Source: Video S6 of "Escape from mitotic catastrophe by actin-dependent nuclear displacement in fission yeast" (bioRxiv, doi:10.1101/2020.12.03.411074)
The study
The authors ask how the nucleus is positioned during mitosis in fission yeast, using temperature-sensitive cell-cycle mutants, time-lapse fluorescence imaging, and mutations or drugs that affect the cytoskeleton.

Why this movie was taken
It tests the role of one formin. The cell is a cut7-22 cdc12-112 double mutant. Cut7 is a kinesin-5 needed for bipolar spindle assembly; its loss gives monopolar spindles and mitotic arrest. Cdc12 is a formin needed to assemble mitotic actin cables and the contractile actomyosin ring. Cells grown at 27°C were shifted to 36°C for 2 h before imaging began. Green is Cut11-GFP (nuclear envelope, also the mitotic spindle pole body); magenta is mCherry-Atb2 (α2-tubulin, microtubules); overlap looks white. Actin is not labelled. Single panel; the cell outline is not marked. The printed clock runs from 0 to 40 min; the frame interval is not stated and the sample frames show no scale bar.

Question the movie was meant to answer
When Cdc12 function is also impaired, what happens over time to the position of the nucleus in a cut7-22 cell?

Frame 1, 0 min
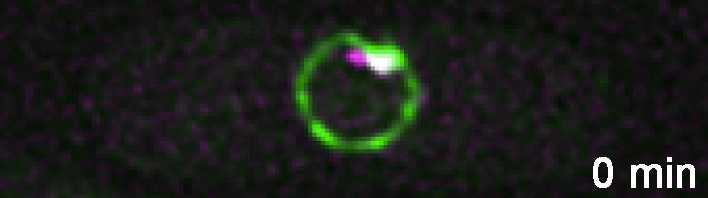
This fission yeast cell divides by closed mitosis, so its nuclear envelope stays intact while the spindle forms inside. In interphase, cytoplasmic microtubule bundles push against the cell ends and keep the nucleus central. On mitotic entry these bundles disassemble, tubulin is redeployed into the spindle, and Cut11 gathers at the spindle pole bodies (SPBs) as they insert into the envelope. Cut7 normally slides antiparallel microtubules apart to separate the SPBs. With Cut7 disabled, the poles stay together and the cell arrests, giving a long window in which to ask what moves or holds a nucleus without its interphase microtubule array. Cdc12 is impaired too, so the experiment probes whether the mitotic actin it builds, in cables or the ring, contributes.

The cell already looks arrested with a monopolar spindle. Cut11 traces a closed, nearly round envelope and concentrates at one site on its edge, where the unseparated SPBs probably sit. A short tubulin stub extends from there just inside the envelope, and no bipolar spindle or cytoplasmic bundles are evident. The nucleus starts at the cell middle, within about 3% of the cell length, judged from the faint cytoplasmic background that reveals both cell ends. Actin is unlabelled, so its loss is inferred from genotype and temperature.

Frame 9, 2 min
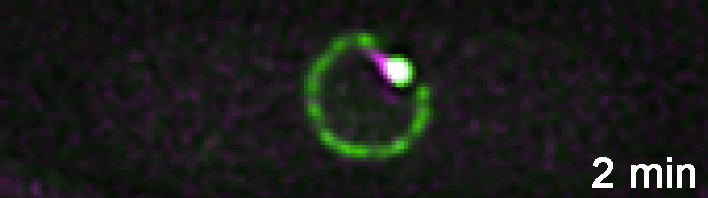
The spindle stays monopolar. The Cut11 patch, elongated along the envelope at 0 min, is now one compact spot overlapping the brightest tubulin, as expected if the two SPBs remain side by side without Cut7 to slide them apart. The change in shape could be the pole pair rotating or shifting in focus, rather than the SPBs moving closer together. Tubulin now forms a short arm along the envelope and a fainter one pointing inward, suggesting a small fan of dynamic microtubules growing from one pole into the nucleus.

The nucleus remains round and has shifted by a little under a tenth of its diameter, roughly at right angles to the direction of its SPBs, so the pole does not seem to be leading it. A single step this small could be jiggling or stage drift, so it does not yet show directed movement. The envelope seems broken beside the SPBs, but the dark halo around that bright spot suggests image processing rather than rupture.

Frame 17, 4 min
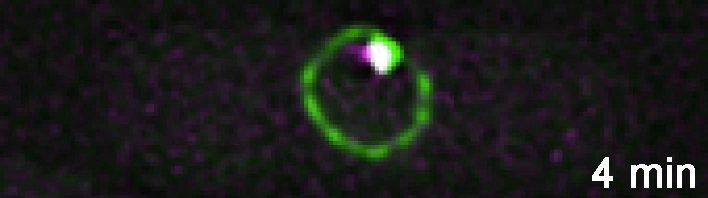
The nucleus holds its place while its spindle pole moves around the edge. The joint Cut11 and tubulin spot has travelled roughly 30° along the envelope, yet the nuclear centre has barely moved. The small shift seen at 2 min has not continued, so it now looks more like jiggling than directed transport. The pole may have slid within the envelope or the whole nucleus may have turned; with no second landmark, these cannot be separated.

The spindle remains monopolar. Tubulin is now a compact mass with one short, faint arm, and Cut11 extends beyond it on the outer side. That fits SPBs embedded in the envelope, with microtubules growing from their nuclear face. The shorter arms probably reflect microtubule turnover or tilt out of focus.

The nuclear outline is slightly less round, flattened beside the pole. Microtubules pushing or pulling locally could do this, but so could a change of focal plane. Two steps are too few to judge Cdc12's role.

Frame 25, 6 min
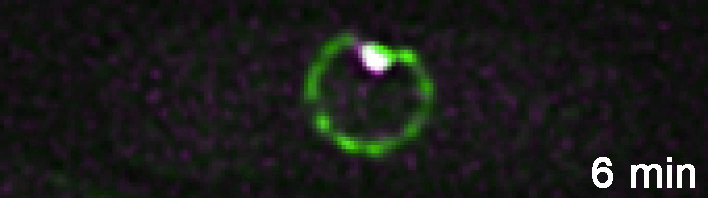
The nucleus again stays in place: its centre has shifted by only a few percent of its diameter, so after 6 min there is still no directed displacement. The spindle remains monopolar, with tubulin and Cut11 still overlapping in one compact spot. The side arm seen at 4 min is gone, leaving only a slight tubulin bulge toward the nuclear interior. Turnover of short microtubules could explain this, as could an arm tilting out of focus.

The pole has moved much less than in the previous step, about 10–15° along the envelope. The envelope now looks slightly dented at the pole, with Cut11 running from it to a shoulder on one side. Microtubules linked to chromosomes might tug the SPBs inward, but a tilted view would look similar. The former gap beside the SPBs is bridged and a new one lies on their other side, supporting an intact envelope. Brighter Cut11 beads elsewhere may be clustered nuclear pores or uneven focus.

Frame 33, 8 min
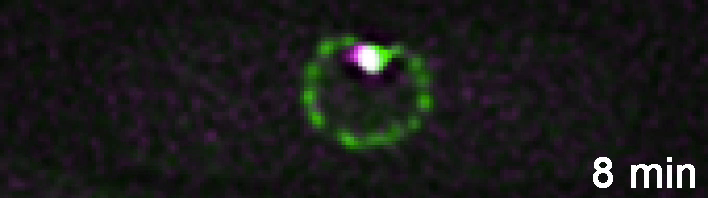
The nucleus is still holding station: its centre has moved by only a few percent of its diameter, so 8 min into the record there is no sustained displacement. The spindle remains monopolar, and the pole has shifted only slightly along the envelope, so the faster swing seen by 4 min has not continued.

The microtubules have reoriented around the pole. Tubulin now projects sideways, while Cut11 extends to the opposite side, replacing the slight inward bulge at 6 min. Regrowth of short microtubules in a new direction, or rotation of the joined SPBs, could produce this.

The pole still sits inside the envelope's otherwise round contour. This persistence makes a brief fluctuation less likely, but a tilted view could still mimic an inward dent. Cut11 around the rest of the nucleus looks dimmer and more evenly beaded, probably nuclear pore clusters seen at a different focus. The rim remains traceable, giving no sign of rupture.

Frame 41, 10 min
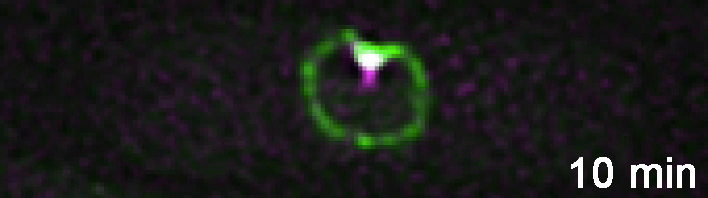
The nucleus remains in place, its centre still within a few percent of its diameter of the 8 min position, so impaired Cdc12 has produced no clear displacement so far. The monopolar spindle has reorganised instead: the sideways tubulin arm is gone and a short arm now points straight into the nucleus, reaching about a quarter of the way across. The pole itself has barely moved, so microtubule turnover or pivoting at the joined SPBs explains this better than rotation of the whole nucleus.

The envelope now folds in more sharply at the pole. Cut11 runs from raised shoulders on either side down to the SPBs, making a real indentation more likely than the tilted view considered earlier. The inward arm may be pulling on the SPBs through chromosome attachments, while an external push is possible but no cytoplasmic microtubules are visible. The rest of the rim is smoother and slightly oblong, consistent with an intact, deformable envelope, though focus may contribute.

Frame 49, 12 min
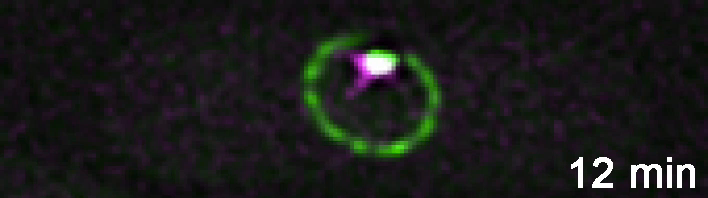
The monopolar spindle has rearranged its microtubules again without separating its poles. The single arm that pointed straight inward is gone. Tubulin now spreads from one side of the SPBs as a short stub along the envelope and a thin oblique arm reaching about a quarter of the way across the nucleus. Short microtubules growing and shrinking from the joined SPBs would explain this repeated searching, since the pole has kept nearly the same place relative to the nuclear centre.

The nucleus has shifted by only about 6% of its diameter, carrying the pole with it, so there is still no sustained displacement.

The envelope is rounder, and the Cut11 shoulders flanking the pole are gone. Cut11 now caps the outer side of the tubulin, still well inside the rim's contour, with gaps on both sides. The fold may have relaxed or tilted out of focus, so the 10 min case for a true indentation is weaker. The slightly larger outline probably reflects focus rather than growth.

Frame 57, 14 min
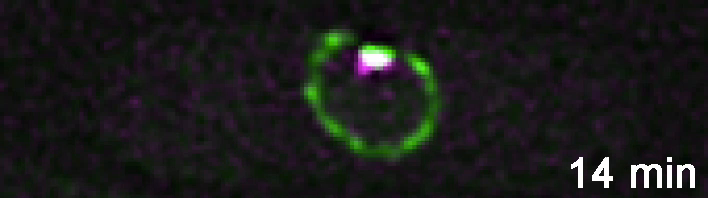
The microtubules have retracted toward the pole while the nucleus stays put: its centre has moved by no more than a percent or two of its diameter. Both the stub along the envelope and the thin oblique arm seen at 12 min are gone, leaving a compact tubulin mass with a small bulge on the same side. Shrinkage of short dynamic microtubules probably explains this, though an arm could have tilted out of focus. The spindle is still monopolar.

The SPBs have shifted outward by about 5% of the nuclear diameter, so they sit less deeply inside the envelope's contour. Losing the arms may have relieved an inward pull, but timing alone cannot show that. Cut11 again forms a raised shoulder on one side of the pole, and the envelope is flatter along part of its far side. These shape changes without displacement suggest local forces on a flexible envelope, or a changed focal plane, rather than transport of the whole nucleus.

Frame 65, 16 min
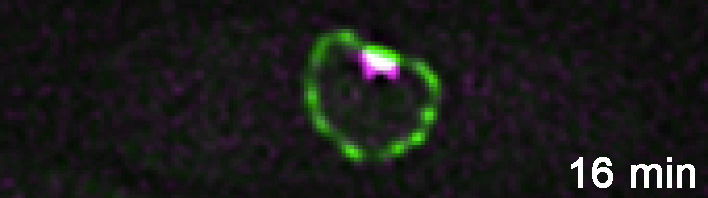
The nucleus still keeps its place, its centre moving by about 2% of its diameter, while the envelope at the pole becomes continuously traceable. Cut11 now runs almost without a break from a rounded shoulder on one side, down across the SPBs and up to a lower shoulder on the other. This is the clearest sign since 10 min that the envelope is intact there, and flattened or shallowly indented, with the earlier gaps probably due to focus or image processing.

The SPBs have hardly changed depth: they have slid by about 4% of the nuclear diameter, mostly sideways along the envelope. The spindle is still monopolar, with tubulin on the nuclear face now forming two stubby corners instead of one bulge, probably short microtubules splaying from the joined poles. The flattening is present without a long inward arm, so it does not need one pulling on the SPBs. Short chromosome-attached microtubules, slack envelope or an unseen outside force remain possible.

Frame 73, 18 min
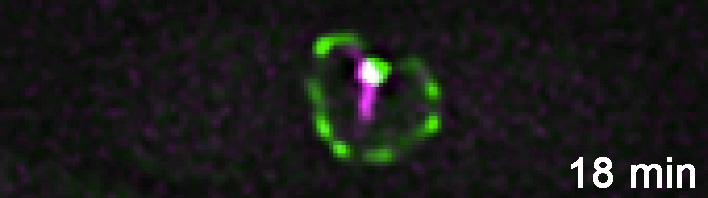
The monopolar spindle has grown a distinct arm again while the nucleus stays put, its centre shifting by only about 2% of its diameter. The two stubby corners of tubulin at 16 min are replaced by one narrow bundle reaching from the SPBs past the middle of the nucleus, nearly 40% of a nuclear diameter long and the longest inward arm so far. It ends short of the far envelope, so it is probably not pushing against it. A fainter tubulin strand runs the other way, toward the envelope shoulder. It could lie inside the nucleus or on its cytoplasmic side.

The SPBs now sit about 10% of the nuclear diameter deeper than at 16 min. A long arm and a deeper pole appearing together partly revive the idea of an inward pull, but the flattening at 16 min without such an arm argues against a simple link. The pole may instead have rolled onto the nucleus's upper or lower face, which would also look deeper. Cut11 is patchier beside the pole, so the fold cannot be traced continuously.

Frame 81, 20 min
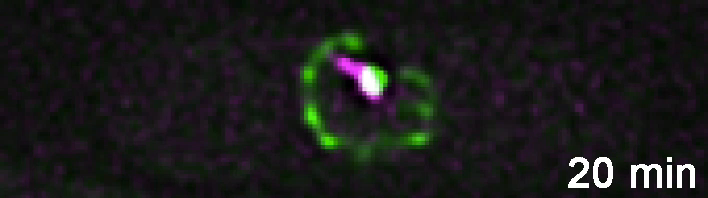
The joined SPBs have switched their microtubules to a new direction. The long inward bundle seen at 18 min has shrunk to a slight nub, while a thick arm now extends where the faint strand ran, about a third of a nuclear diameter toward the envelope shoulder. One microtubule set probably shortened as another grew, though the whole array could have pivoted. The spindle remains monopolar.

The pole lies deeper still, by about 7% of the nuclear diameter, although the inward arm is nearly gone. This again weakens a simple pull by that arm. The new arm's tip lies close to the envelope, so it could be pushing there and driving the pole inward, but a pole rolled onto the nucleus's upper or lower face would look the same.

The nucleus has shifted by roughly 6% of its diameter, no more than in earlier wobbles, so halfway through there is no sustained displacement. Cut11 is dimmer and patchier opposite the pole, probably because focus changed.

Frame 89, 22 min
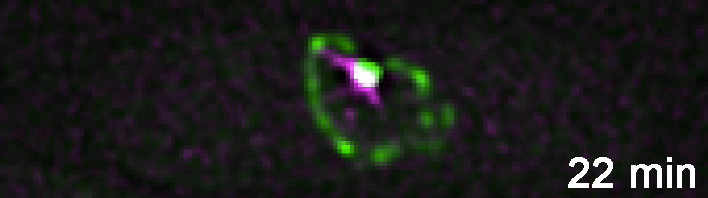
The nucleus has changed shape more than place: its round envelope is now drawn out obliquely, with a sharp Cut11-marked corner just beyond the tip of the tubulin arm that was growing toward the shoulder at 20 min. That arm is thinner but still spans about a third of a nuclear diameter, so its microtubules are probably pushing the flexible envelope outward. This strengthens the pushing idea, though the corner could be held by something unlabelled outside.

A second, thin arm has regrown on the other side of the SPBs, pointing inward. It ends well short of the far envelope, so it cannot directly explain the stretching there, where Cut11 is broken into beads. Internal rearrangement, tilt or focus could contribute.

The SPBs remain one spot and lie about 6% of the nuclear diameter further outward, despite the new inward arm, again arguing against a simple pull. The nuclear centre shifts by roughly 6–8%, mostly through this elongation, so directed transport is still not evident.

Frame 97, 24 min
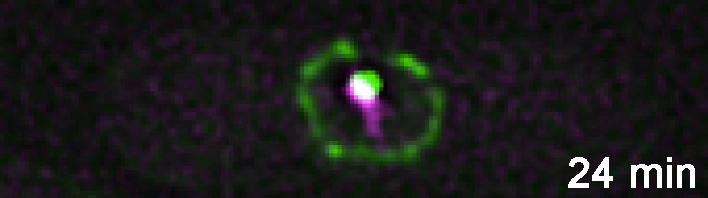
The nuclear envelope rounds up again, to about the proportions it had at 20 min, as the tubulin arm aimed at its shoulder disappears. The sharp corner that arm reached at 22 min is gone too. Losing both together strengthens the idea that intranuclear microtubules were pushing the envelope out locally, although the record does not show which went first, and tilt could contribute. Cut11 is again nearly continuous along the far side, so the beads there were probably a focus effect or a temporary distortion, not damage.

The spindle remains monopolar, and its inward arm has lengthened to nearly 40% of a nuclear diameter and swung to point more directly across the nucleus, passing the middle but ending short of the far envelope. The joined SPBs lie about 10% of the nuclear diameter deeper even though the shoulder arm is gone, so that arm's push cannot alone explain the depth; an inward pull or a rolled pole remains possible.

The nuclear centre shifts by only about 3–4% of its diameter, mostly by recovering its shape, so there is still no sustained displacement.

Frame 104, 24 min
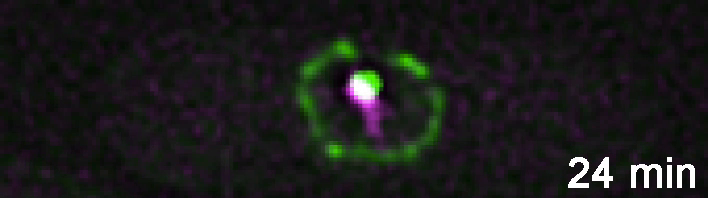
The system shows no new change: the clock still reads 24 min, and the envelope, joined SPBs and inward tubulin arm are all the same as before. This is the same recorded moment held on screen, so it is not evidence that the spindle paused or that the nucleus was stable for any further time.

The hold does suggest that the cell was sampled only about every 2 min, the spacing of the clock readings so far. Fission yeast microtubules can grow or shrink by micrometres in that time, so an arm that seems to swing between time points may really be one bundle lost and another regrown. For the same reason, whether the shoulder arm shrank before the envelope rounded up probably cannot be recovered from this movie, and the pushing explanation still rests on the two coinciding.

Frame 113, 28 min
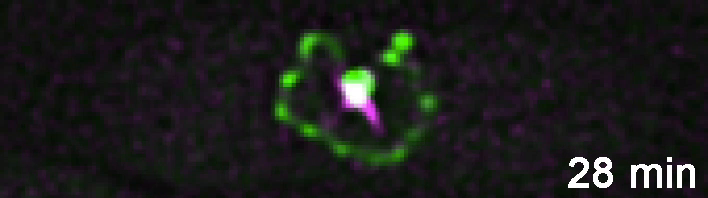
The nuclear envelope is deforming again, this time without a visible microtubule pushing out its corners. By 26 min the nucleus had become obliquely oblong while the long inward arm shrank to short, splayed stubs. By 28 min one thin oblique arm had regrown to about a third of a nuclear diameter, ending well short of the envelope, yet the Cut11 rim was angular, with a side bulge and a deep fold from one shoulder toward the SPBs. Microtubule pushing therefore cannot explain all the shape changes, even if it made the corner at 22 min. Fission yeast in mitosis switches off the lipin Ned1 through CDK and so adds nuclear membrane for division (PMC4728079); without spindle elongation, that membrane may be slack and easily folded. Faint microtubules or outside forces remain possible.

The spindle stays monopolar. Two bright Cut11 beads beyond the other shoulder lack tubulin, so they are probably envelope or pore clusters, not a separated SPB.

The nuclear centre shifts by about 11% of its diameter over these 4 min, mostly between 26 and 28 min and partly because one side bulges more than the other moves. That is not yet sustained displacement.

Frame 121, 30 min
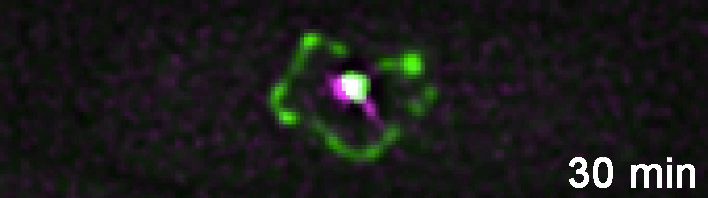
The nuclear envelope keeps buckling while the nucleus stays put: its centre moves by only a few percent of its diameter, so the larger step at 28 min has not become directed movement. The Cut11 rim is more angular, with one side flattened and the part near the thin tubulin arm drawn inward. The arm's tip has hardly advanced, yet it now lies close to that rim. Pushing should bulge the envelope outward, so slack membrane, an attachment or an outside force fits better, though tilt or focus could contribute.

The joined SPBs remain monopolar, but the arm is thinner and a tubulin lobe has appeared on another side. Cut11 has shifted from their outer face to the side opposite this lobe, suggesting that the pole pair pivoted or regrew microtubules. The paired Cut11 beads are now one bead with a short strand toward the pole, still without tubulin, supporting envelope rather than a separated SPB. The deep fold can no longer be traced.

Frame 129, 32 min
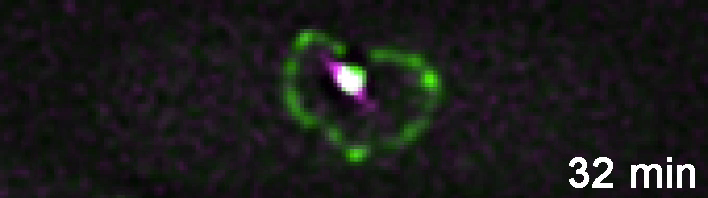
The nuclear envelope relaxes from its buckled, angular shape into a smoother, heart-like outline with the joined SPBs at the notch, while the nucleus shifts by only about 6% of its diameter. Much of that shift comes from the once-flattened side filling out again, so sustained displacement is still absent. The Cut11 bead beyond the shoulder now lies within a nearly continuous rim, further supporting an envelope or pore cluster rather than a separated SPB.

The inward tubulin arm has shortened and faded as the nearby rim moved outward. This again argues against pushing there; a released attachment, slack membrane or changed focus could explain it. A new Cut11-marked corner at the far side lies well beyond any visible tubulin.

On the other side of the SPBs, the tubulin lobe has become a thin spike toward the opposite shoulder. The two arms nearly align, but the single Cut11 spot lies between them, so this is not a bipolar spindle. The SPBs have moved outward by about 5% of the nuclear diameter.

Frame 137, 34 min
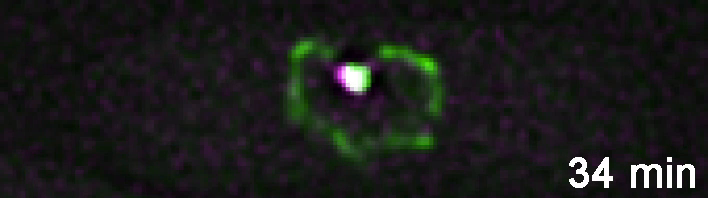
The monopolar spindle has pulled in both of its arms, yet the nuclear envelope becomes angular again. The spike toward the shoulder has shrunk to a small tubulin bulge and the opposite inward arm is essentially gone, probably through microtubule shortening, although tilt could hide a thin bundle. Cut11 still lies on the side of the pole away from the bulge, and it remains a single spot, so the SPBs are still together.

With no visible arm reaching it, the far envelope has flattened and formed a new Cut11-marked corner to one side of the earlier one, which has dimmed. The shoulder near the lost spike also persists. Slack membrane, chromosomes inside or unlabelled outside forces could shape the envelope, so this further weakens microtubule pushing as a general cause. Dimmer rim segments and gaps probably reflect focus.

The nuclear centre shifts by about 5% of the nuclear diameter and the pole by about 4%, both within the earlier wobble, so the nucleus remains without sustained displacement at 34 min.

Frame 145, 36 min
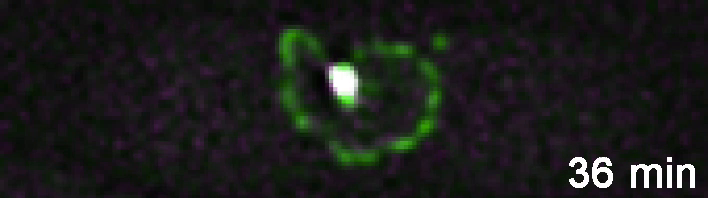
The nuclear envelope has redistributed its bends while the nucleus only wobbles: its centre shifts by about 5% of its diameter, reversing the step at 34 min. The far side, flattened and cornered at 34 min, is rounded again, while the shoulder beside the pole has become a narrow lobe. Cut11 runs down the lobe's inner side toward the SPBs, so a real cleft is likely there. No tubulin arm reaches the lobe, so again slack membrane or unlabelled forces are more likely than microtubule pushing.

The SPBs have shifted about 8% of the nuclear diameter toward that lobe's side, and the small tubulin bulge is gone. Tubulin is now a compact oval, with Cut11 showing at both ends. The joined SPBs may have turned or moved slightly apart, but there are no resolved poles or spindle between them, so it remains monopolar.

A small Cut11 dot without tubulin now lies just outside the rim, near a bright stretch seen at 34 min. It is probably the tip of a thin envelope protrusion or a membrane fragment, not a separated SPB.

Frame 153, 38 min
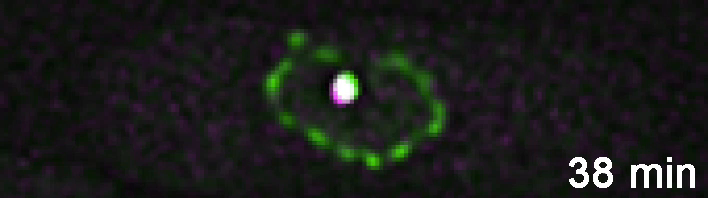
The joined SPBs are again one compact, round spot, so the spindle stays monopolar and the possible slight pole separation I raised at 36 min looks more like a turned or tilted pole pair. Cut11 no longer caps both ends. It sits on one side of the spot, with a trace of tubulin on the other. No tubulin arm is visible, so the microtubules are probably very short or pointing out of the focal plane.

The envelope still changes shape without an arm. The narrow lobe beside the pole has broadened, its Cut11-marked inner side no longer reaches the SPBs, and the far side has drawn into a blunt corner. Slack membrane or unlabelled forces remain likelier than microtubule pushing. The rim is more beaded, probably from pore clustering or focus. The Cut11 dot outside it has gone, perhaps a retracted protrusion or one out of focus.

The nuclear centre moves by about 5% of its diameter, partly because the far side bulges, so the nucleus has deformed repeatedly without sustained displacement.

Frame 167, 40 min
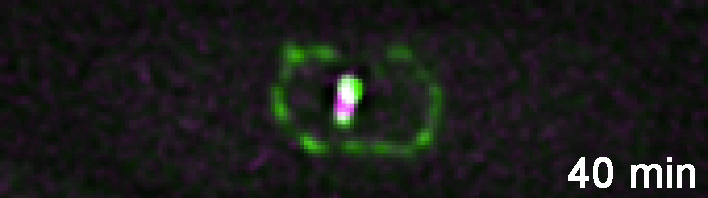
The pole pair may finally be separating. Tubulin now forms a short, thick bar, with a large Cut11 patch at its original end and a smaller one at the other, about a fifth of a nuclear diameter away. That is how a short bipolar spindle would look, and earlier arms had no such cap. More than 80% of cut7-22 cells arrest with monopolar spindles, but some do form short ones (PMC6325904), through residual Cut7-22 or other spindle proteins, so the Cut11 at both ends at 36 min may have been an early sign that I dismissed too readily at 38 min. The second cap outshines every rim bead now, but envelope beads at 28 min were as bright, so one time point cannot exclude a bundle ending beneath an envelope or pore cluster.

The envelope changes from oblique to boxier, its far corner flattening, while its centre moves by only a percent or two of its diameter. Over 40 min the nucleus has deformed repeatedly yet stayed near its starting place. In the study's cut7-22 example with working Cdc12, the nucleus moved by nearly half its diameter in 42 min. That contrast implicates Cdc12-built actin, but 27 of 57 cut7-22 cells kept a central nucleus and were headed for the cut phenotype, so one still nucleus is not proof.

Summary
In fission yeast's closed mitosis, kinesin-5 Cut7 separates the spindle pole bodies (SPBs) inside an intact nuclear envelope. With Cut7 impaired, this cell began with one joined pole at the nuclear edge and kept a monopolar spindle for nearly the whole record. Short microtubule arms repeatedly grew, shrank and changed direction: inward at 10 and 18 min, toward the envelope shoulder at 20–22 min, inward again at 24 min, then obliquely at 28–30 min. The longest were nearly 40% of a nuclear diameter. The Cut11-marked envelope began nearly round, developed a corner beside an arm at 22 min, lost it at 24 min, then became repeatedly angular from 28 min, often without an arm touching the bend. The coincidence at 22–24 min suggests occasional microtubule pushing, but slack membrane or unlabelled forces probably contributed more later. At 40 min a tubulin bar had Cut11 at both ends, perhaps a late, short bipolar spindle. Throughout, the nucleus wobbled and deformed without travelling.

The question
With Cdc12 also impaired, the nucleus stays near its starting position. At 10, 20, 30 and 40 min its centre lies within about a tenth of its starting diameter of where it began. Its largest 2-min steps, 8–9% at 2 and 28 min, were not sustained and partly reflected changing shape. Faint cytoplasmic background reveals the cell ends, which do not drift appreciably, and the nucleus remains within about 3% of the cell length of mid-cell. For this cell the movie answers clearly: no sustained displacement.

The study's other movies supply the contrast. In a cut7-22 cell with working Cdc12 (Video S2), the nucleus shifts by nearly half its diameter in 42 min, ending on one side of a medial band that is presumably the ring. In a latrunculin A-treated cut7-22 cell (Video S5) it remains near the middle. Together these fit a role for Cdc12-built cables or ring, but do not tell the two apart. One cell cannot settle it: according to the study, 30 of 57 cut7-22 cells displaced their nuclei, while 27 of 57 kept a central nucleus and were headed for the cut phenotype. Unlike the cut cell in Video S3, this nucleus is not split in two, which is consistent with a missing or inactive ring; actin is unlabelled, so that is inferred. Counts of double-mutant cells are needed.

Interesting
First, the nuclear outline lengthens by roughly a third between 0 and 40 min, with little change in width, while becoming angular. Mitotic CDK inactivates the lipin Ned1 and expands the envelope (PMC4728079), so membrane for a spindle that never elongates might accumulate; flattening or focus are alternatives. The latrunculin-treated cut7-22 nucleus also becomes angular, so F-actin is probably not required for the bending. Confidence is moderate. Three-dimensional volume and surface measurements, with lipid synthesis inhibited, would test this.

Second, the pole shifts from the nuclear edge at 0 min to near the projected middle, first at about 28 min and again by 40 min. The nucleus may have rolled, placing the SPBs on its upper or lower face, or the envelope may have folded deeply inward. Confidence in the shift is high, but low in its cause. Z-stacks with separate SPB and chromosome markers would distinguish these.

Third, the Cut11-capped bar at 40 min could mean late pole separation through residual Cut7 or Cut7-independent forces; a minority of cut7-22 cells do form short spindles (PMC6325904). Confidence is low, because it is the last time point. Longer imaging with a dedicated SPB marker, and a stronger Cut7 block, would test it.

